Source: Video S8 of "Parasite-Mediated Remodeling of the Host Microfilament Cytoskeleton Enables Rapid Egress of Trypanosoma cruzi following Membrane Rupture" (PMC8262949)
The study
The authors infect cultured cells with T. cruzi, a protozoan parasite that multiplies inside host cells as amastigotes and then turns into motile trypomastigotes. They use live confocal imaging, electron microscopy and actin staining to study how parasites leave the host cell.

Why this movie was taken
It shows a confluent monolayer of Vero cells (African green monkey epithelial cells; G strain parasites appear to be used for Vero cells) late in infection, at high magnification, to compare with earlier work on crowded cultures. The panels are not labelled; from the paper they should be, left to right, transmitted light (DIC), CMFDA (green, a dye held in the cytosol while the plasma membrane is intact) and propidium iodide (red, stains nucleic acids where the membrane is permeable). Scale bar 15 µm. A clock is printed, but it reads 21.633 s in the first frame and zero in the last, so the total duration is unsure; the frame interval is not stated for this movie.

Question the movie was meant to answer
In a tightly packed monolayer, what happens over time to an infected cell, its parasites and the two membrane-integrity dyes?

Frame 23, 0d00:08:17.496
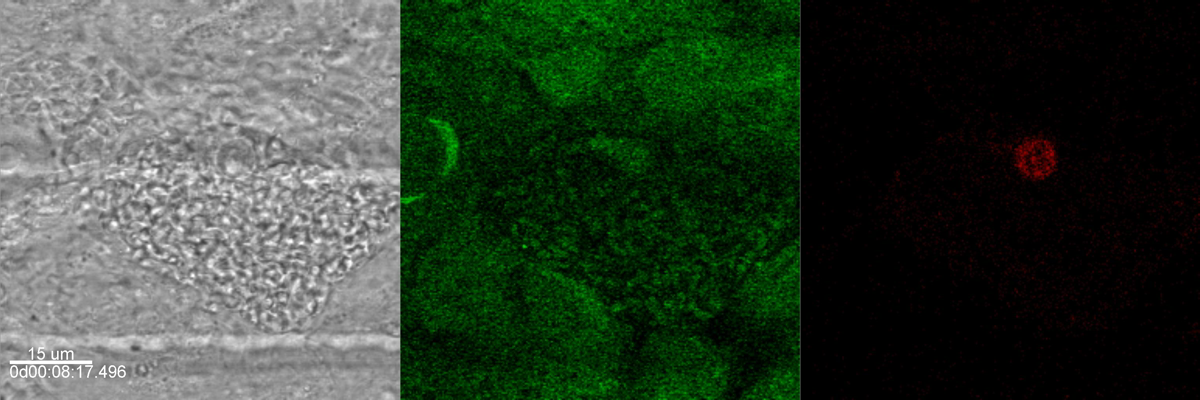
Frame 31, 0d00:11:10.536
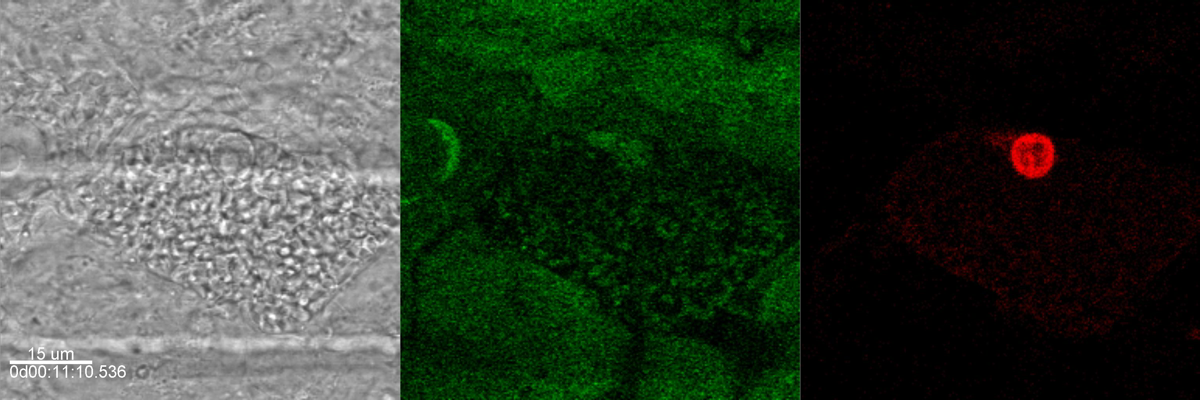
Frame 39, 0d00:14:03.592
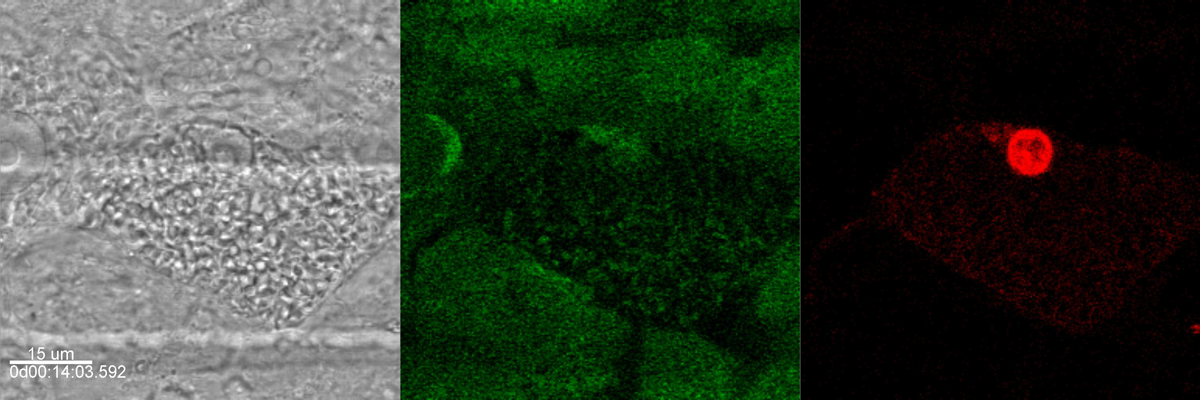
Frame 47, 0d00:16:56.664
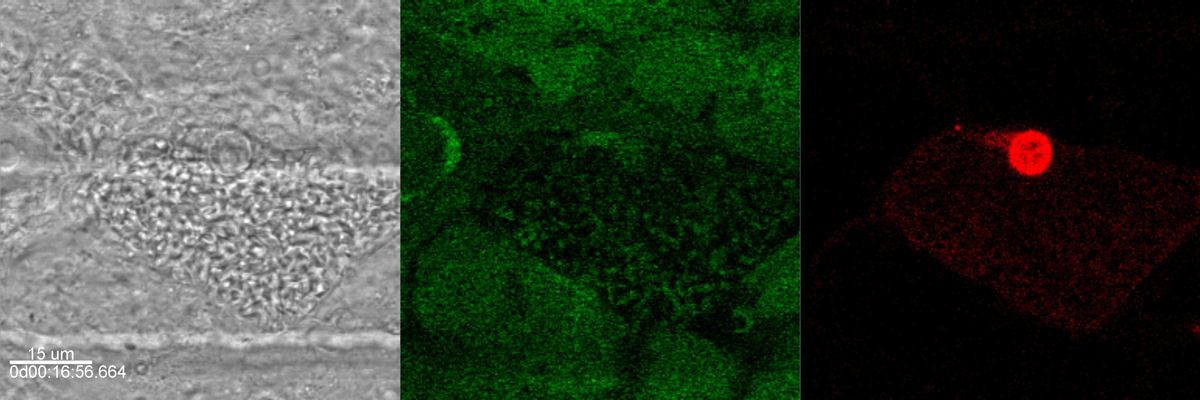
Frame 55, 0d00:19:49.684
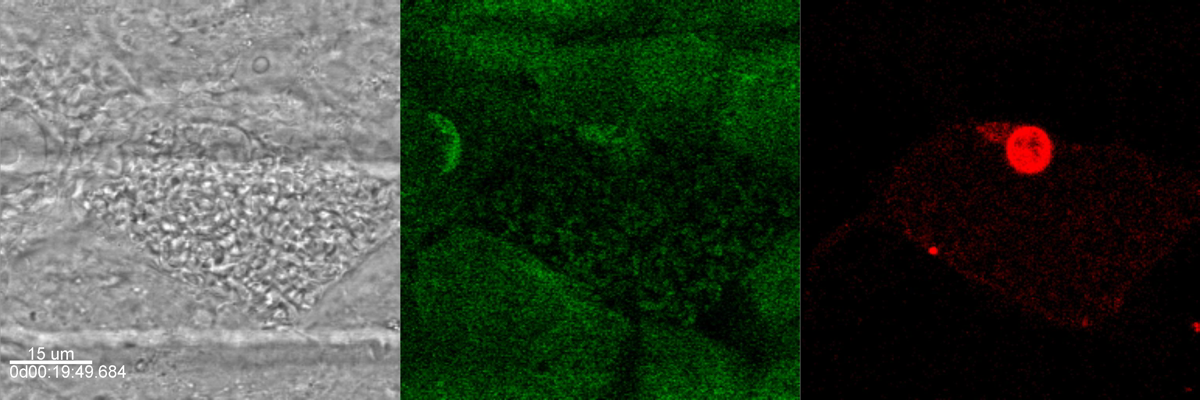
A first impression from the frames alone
Loss of the host barrier is uncoupled from emptying: the leaky ghost keeps its moving parasites for almost 14 minutes. Seen: CMFDA falls by 7:34 and nuclear propidium iodide is bright by 7:56. The parasite texture still fills the same borders and rearranges at 21:16, with only single bodies outside. Known: the plasma membrane must be crossed for spread, and leakage to small dyes does not require a hole large enough for a parasite. Inference: the first lesion passes small molecules but not most parasites, or a residual cortex, basal and apical attachments, or neighbours cage them. A second, mechanical step would then be needed for bulk exit.

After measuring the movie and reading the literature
Leaky host cell stays packed with parasites
In one cell, in one crowded monolayer, the outer membrane became leaky yet the cell still looked packed with moving parasites about 14 minutes later, while moving bodies appeared outside it within about a minute; the authors already describe delayed dispersal in this movie and attribute it to tight cell packing, which was not tested.

The tests that would settle why parasites stay (stacks, graded dextrans, actin or membrane labels, removal of a neighbour) do not exist for this movie. What follows describes one cell in one plane; cause is inference.

The retention is real. In Video S8 propidium iodide starts to enter the nucleus at frame 21 and CMFDA falls mainly from frame 22, while a neighbour keeps its dye. About twelve minutes later motion inside is still above its earlier level and covers 99% of the same region; contents reshuffle between frames to the end. The same measure detects emptying in S2 and S7 within 1.5 to 3 minutes.

Two details need correcting. The moving area grows 18-20% at the breach and then returns to its starting value, with the lower tip pushing into the gap. And moving bodies over the cells above rise from none before the breach to about four per frame from frame 23, roughly 43 seconds after the first PI rise. These counts are approximate: background change also rose, one body precedes PI entry, and an infected neighbour lies close by.

Some measurements cut against any simple story. The final area is no smaller than before the breach, so net loss is not demonstrated. Occupancy saturates in a packed cell and motion is not a count, as S3 shows. Near-full retention is seen in 1 of 5 breached cells. S4 ends too early to test it. Of the three other informative cells, two speak against packing as the sole cause: the HeLa cell of S7 empties fast in a confluent-looking field, and the S3 cell keeps about 70% occupancy at 7.6 minutes in an open one.

The broad reading I keep is slow dispersal limited by the breach, neighbours and remaining envelope, about 65%, with packing as main factor about 40%. A lesion that excludes parasites is disfavoured by the early bodies outside, but hole size is unmeasured. Residual cortex and loss outside the plane remain open.

The source paper already states the core: its Discussion uses Video S8 to say that tight packing delays trypomastigote dispersion and obscures the moment of rupture. I viewed Figs. 3, 5 and S1; none is stated to show this cell, and the other figures were not opened as images. In malaria, permeabilisation without release is well established under genetic or chemical block; nothing here demonstrates it for T. cruzi. What is left is a modest quantification of a stated result in one cell.

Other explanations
1. Residual actin cortex or cage is the main restraint: about 15%. For: filaments remain after egress (Fig. 5; text), and S3 retains parasites without close neighbours. Against: F-actin is strongly reduced late in infection. Not tested: no actin label here.
2. Size-selective first lesion with a second mechanical step needed for bulk exit: about 8%. For: dyes exchange in minutes while the cell stays packed, and no net loss is measured. Against: moving bodies outside from f23; no second step or bulk exit in the movie. Not tested: no graded tracer.
3. Substantial loss above or below the plane hidden by refilling: about 10%. For: external bodies; occupancy saturates; moving area falls 16% from its peak. Against: motion and texture stay high. Not tested: no stack.
4. Artefact of focus, bleaching or splice: under 2%; neighbour control stable, f60 excluded.

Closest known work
Nearest: PMC8262949 (source; most of the text read). Same movie, same delayed dispersal in words. Left over: a duration, an area curve and approximate external bodies for one cell.
PMC8167364 (opened, passages): malaria red cells become permeable to phalloidin with mobile parasites, but without SERA6 or MSA180 no rupture or release follows. Same: permeability separated from release. Differs: parasite, host cell, genetic block.
PMC5612957 (opened, passages): heparin traps merozoites in phalloidin-permeable red cells.
PMC13228002 (opened, passages): T. cruzi population impedance and egress, not single-cell rupture.
PMC8787462 (opened, passages): trans-sialidase mutants with impaired egress; no post-rupture retention in passages read.
Costales and Rowland 2007: not opened (not returned by search); per the source, some infected cells admit trypan blue before egress.

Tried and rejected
DIC texture-variance outline: leaked into the bright band and the infected neighbour (f14, f29); replaced by temporal-change maps. CMFDA granularity: too noisy to count parasites (10-13 against 7-9 in the neighbour). CMFDA level as parasite count: parasites also hold dye. f60 as a time point: splice. Bleaching: rejected by the stable neighbour. Motion energy as a parasite count: rejected because S3 returns to baseline motion while losing occupancy.

